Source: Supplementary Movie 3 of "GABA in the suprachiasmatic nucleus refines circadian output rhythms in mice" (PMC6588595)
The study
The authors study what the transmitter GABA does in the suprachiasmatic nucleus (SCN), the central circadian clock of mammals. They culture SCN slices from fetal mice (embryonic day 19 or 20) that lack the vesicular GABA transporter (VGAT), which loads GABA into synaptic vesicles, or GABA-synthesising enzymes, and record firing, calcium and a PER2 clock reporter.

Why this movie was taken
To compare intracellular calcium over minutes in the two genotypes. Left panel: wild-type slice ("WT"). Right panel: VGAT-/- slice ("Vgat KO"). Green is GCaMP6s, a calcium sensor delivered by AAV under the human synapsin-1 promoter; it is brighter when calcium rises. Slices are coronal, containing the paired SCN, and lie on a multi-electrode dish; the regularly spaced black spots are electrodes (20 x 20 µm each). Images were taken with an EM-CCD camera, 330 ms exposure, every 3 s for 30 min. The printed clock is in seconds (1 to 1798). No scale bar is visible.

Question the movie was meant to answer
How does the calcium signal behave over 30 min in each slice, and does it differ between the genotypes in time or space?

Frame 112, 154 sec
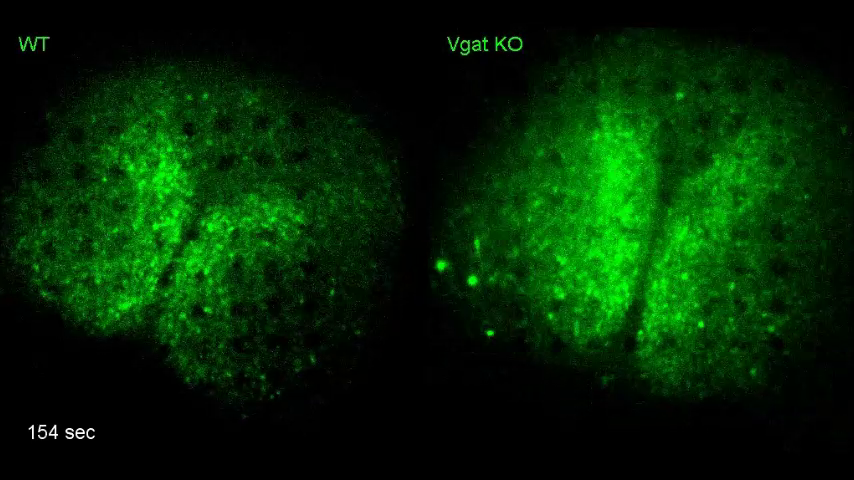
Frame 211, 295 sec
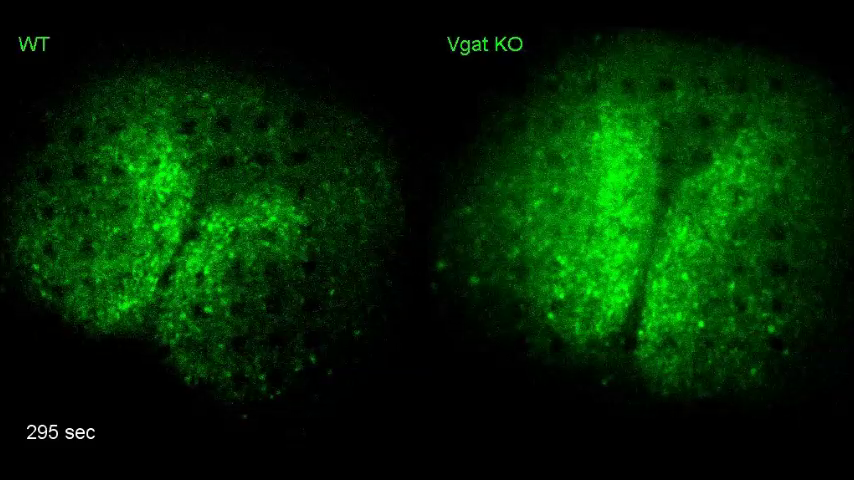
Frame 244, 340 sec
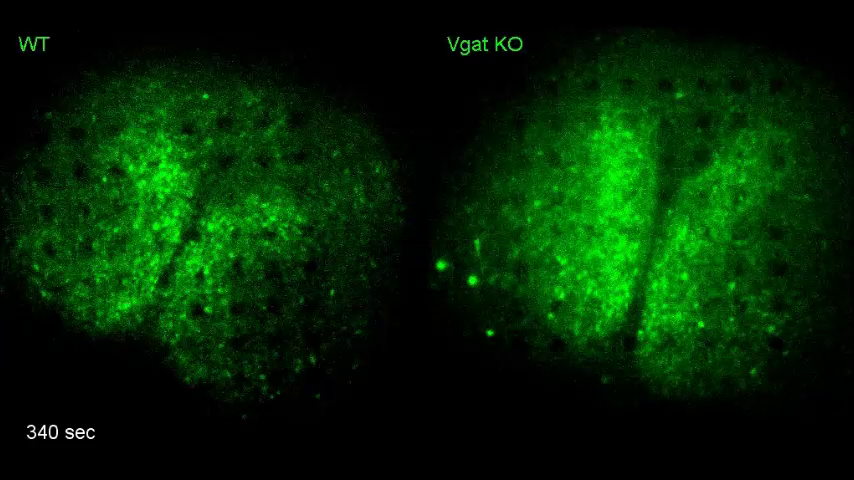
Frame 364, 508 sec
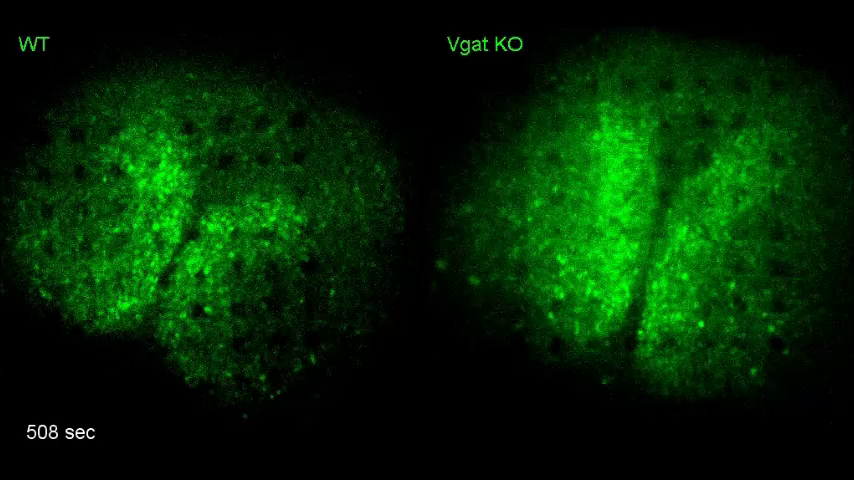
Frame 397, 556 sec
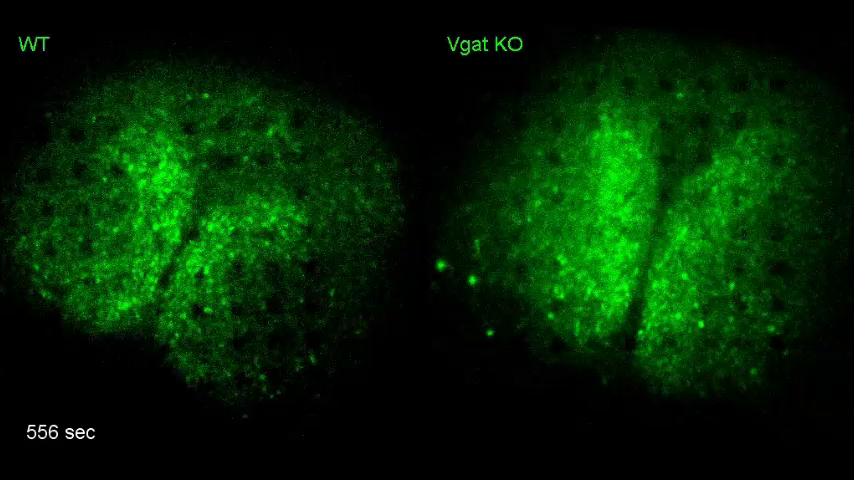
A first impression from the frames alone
Two-stage, nearly all-or-none ignition: the same-sized partial rise either collapses within seconds or saturates. Seen in frames: calcium outside the nuclei roughly doubles at 118, 298, 862 and 1693 s and then falls back. A similar doubling at 319 s and 1135 s is followed by saturation within 3 s, and a smaller rise at 1408 s also ignites. Initial size therefore does not predict outcome. A companion fast recording, according to my notes, shows a partial pulse, a dip, then the full burst about a second later. Inference: the stalled rises may be the first stage alone, with a separate decision (a second cell group, a slow NMDA-type or persistent inward current, or recruitment of the edge cells) setting whether stage two follows.

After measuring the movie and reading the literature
Small calcium pulses often fizzle before full surges
In one brain-clock slice that cannot package GABA, fifteen small calcium pulses died away alone while four look-alike rises led straight into full surges, but one picture every 3 seconds is too slow to tell whether pulse size decides the outcome.

The test this idea needs, many events filmed fast, cannot be run: the paper offers one fast event. Receptor block was not done either. What follows concerns one slice.

That slice, which cannot package GABA, showed ten saturating surges and at least fifteen smaller rises that died within one or two images. The first reader's list is right. The wild-type panel has no rise of the median size, but its noise would hide the smallest.

The claim that equal-sized rises have opposite outcomes is not established. A pulse decays with a time constant near 1.1 s and was sampled every 3 s, so identical pulses would read anywhere from 10 to 159 grey levels; stalled readings were 14-124. Ignited rises tended to be larger (median 78 versus 50, p=0.08). The paper's own electrode record points the same way: in Supplementary Fig. 1b, all five long bursts open with a peak about twice that of the isolated brief spikes. In slice Nj-0 the two overlap. This is close to the reader's own refuting condition, though the opening peak may already include the second stage.

The two-stage idea has better support. The one fast event shows pulse, dip and surge. All four slow surges with an image kept 3 s before had a precursor; the other six cannot be scored. Three of three size-matched pairs of stalled and ignited rises have near-identical maps (r about 0.99), and stalled rises decay like the dip (0.94-1.36 s against 1.16 s). I infer that stalled rises are first stages without a second. Four precursors where about two were expected (p about 0.06) hints that the pulse-to-surge delay varies or is longer than in the fast event.

What decides the outcome was not seen. Maps, baseline and time since the last surge did not separate the groups, but four ignited cases give little power. The second stage starts over nearly the same territory as the first (r=0.97 after decay correction), so nothing suggests that edge cells trigger it. A slow NMDA-type current is only an analogy.

The pattern is not general. Supplementary Fig. 1b and slice Nj-0 show brief spikes before long bursts; most other plotted slices do not.

The paper plots these events (Fig. 4f, 4h, Supplementary Figs 1b, 2a) without analysing them. Breathing-network burstlets are the nearest known case. The authors' long electrode recordings in 100 ms bins could settle the size question.

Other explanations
1. First pulses that ignite are larger (about 45%, can coexist with two stages). For: ignited median 78 versus 50, the largest rise ignited, and taller opening peaks in Supplementary Fig. 1b. Against: overlap here and in Nj-0; the opening 100 ms bin may already contain stage two. Not excluded at 3 s sampling.
2. Precursors are the upstroke of one smooth surge (about 10%). Against: the upstroke has right/dorsal 0.65, precursors 0.36-0.43, and the fast event dips. For: with 4/4 caught where 2 were expected, their lead may not match the one fast event.
3. A separate or edge cell group decides (about 10%). Against: 3 of 3 matched maps alike; decay-corrected start of stage two resembles the start of the first pulse (r=0.97; right/dorsal 0.50 versus 0.43). For: the slight shift to the sides. One event; a small or deep group would be missed.
4. Slow NMDA-type or persistent inward current: plausible by analogy, untested.
5. Artefact (lamp, splice, focus): under 2%. WT shows no matching change and no duplicate frames were found.

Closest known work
Nearest: PMC6964920 (opened, passages): preBötzinger burstlets and bursts in neonatal mouse slices; the small event matches the pre-burst stage, can occur alone, and a threshold process turns it into a burst. Differs: breathing network, faster, excitability manipulated.
PMC6588595 (source, opened): plots small and large events, does not analyse their relation.
PMC7618808 (opened, passages): hypothalamic kisspeptin neurons, miniature synchronisations and a two-transition model. Differs: cell type, peptide, slower.
PMC3795681 (opened, passages): bicuculline-treated cortical cultures; all-or-none network spikes in series about 1 s apart, long silences between. Differs: repeated spikes, not pulse then plateau.
PMC6742722 (opened, passages): AMPA receptors start and NMDA receptors maintain network bursts; mechanism by analogy only.
PMC9023056 (abstract only): burstlet model.
Left as new: apparent stalled first stages in a GABA-deficient fetal slice around the SCN, with matched maps. Not found in searches 17-19, 21-23, 29, 35.

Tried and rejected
Equal size as evidence: rejected, sampling alone can give the spread. Map, baseline and time since surge as predictors: no separation, but with only 4 ignited rises (2-3 s since-surge and baseline tests are weak). A general refractory time: rejected by the 550 s pulse, the 1498 s blip and Supplementary Fig. 1b. WT absence: tested by injection; not firm for the smallest pulses. Skipped frames cannot be viewed. First statistics run crashed on two misestimated clocks and was rerun. Dorsal decay of 1.65 s was distorted by saturation; unsaturated pixels gave 1.16 s. Hourly movie too sparse.

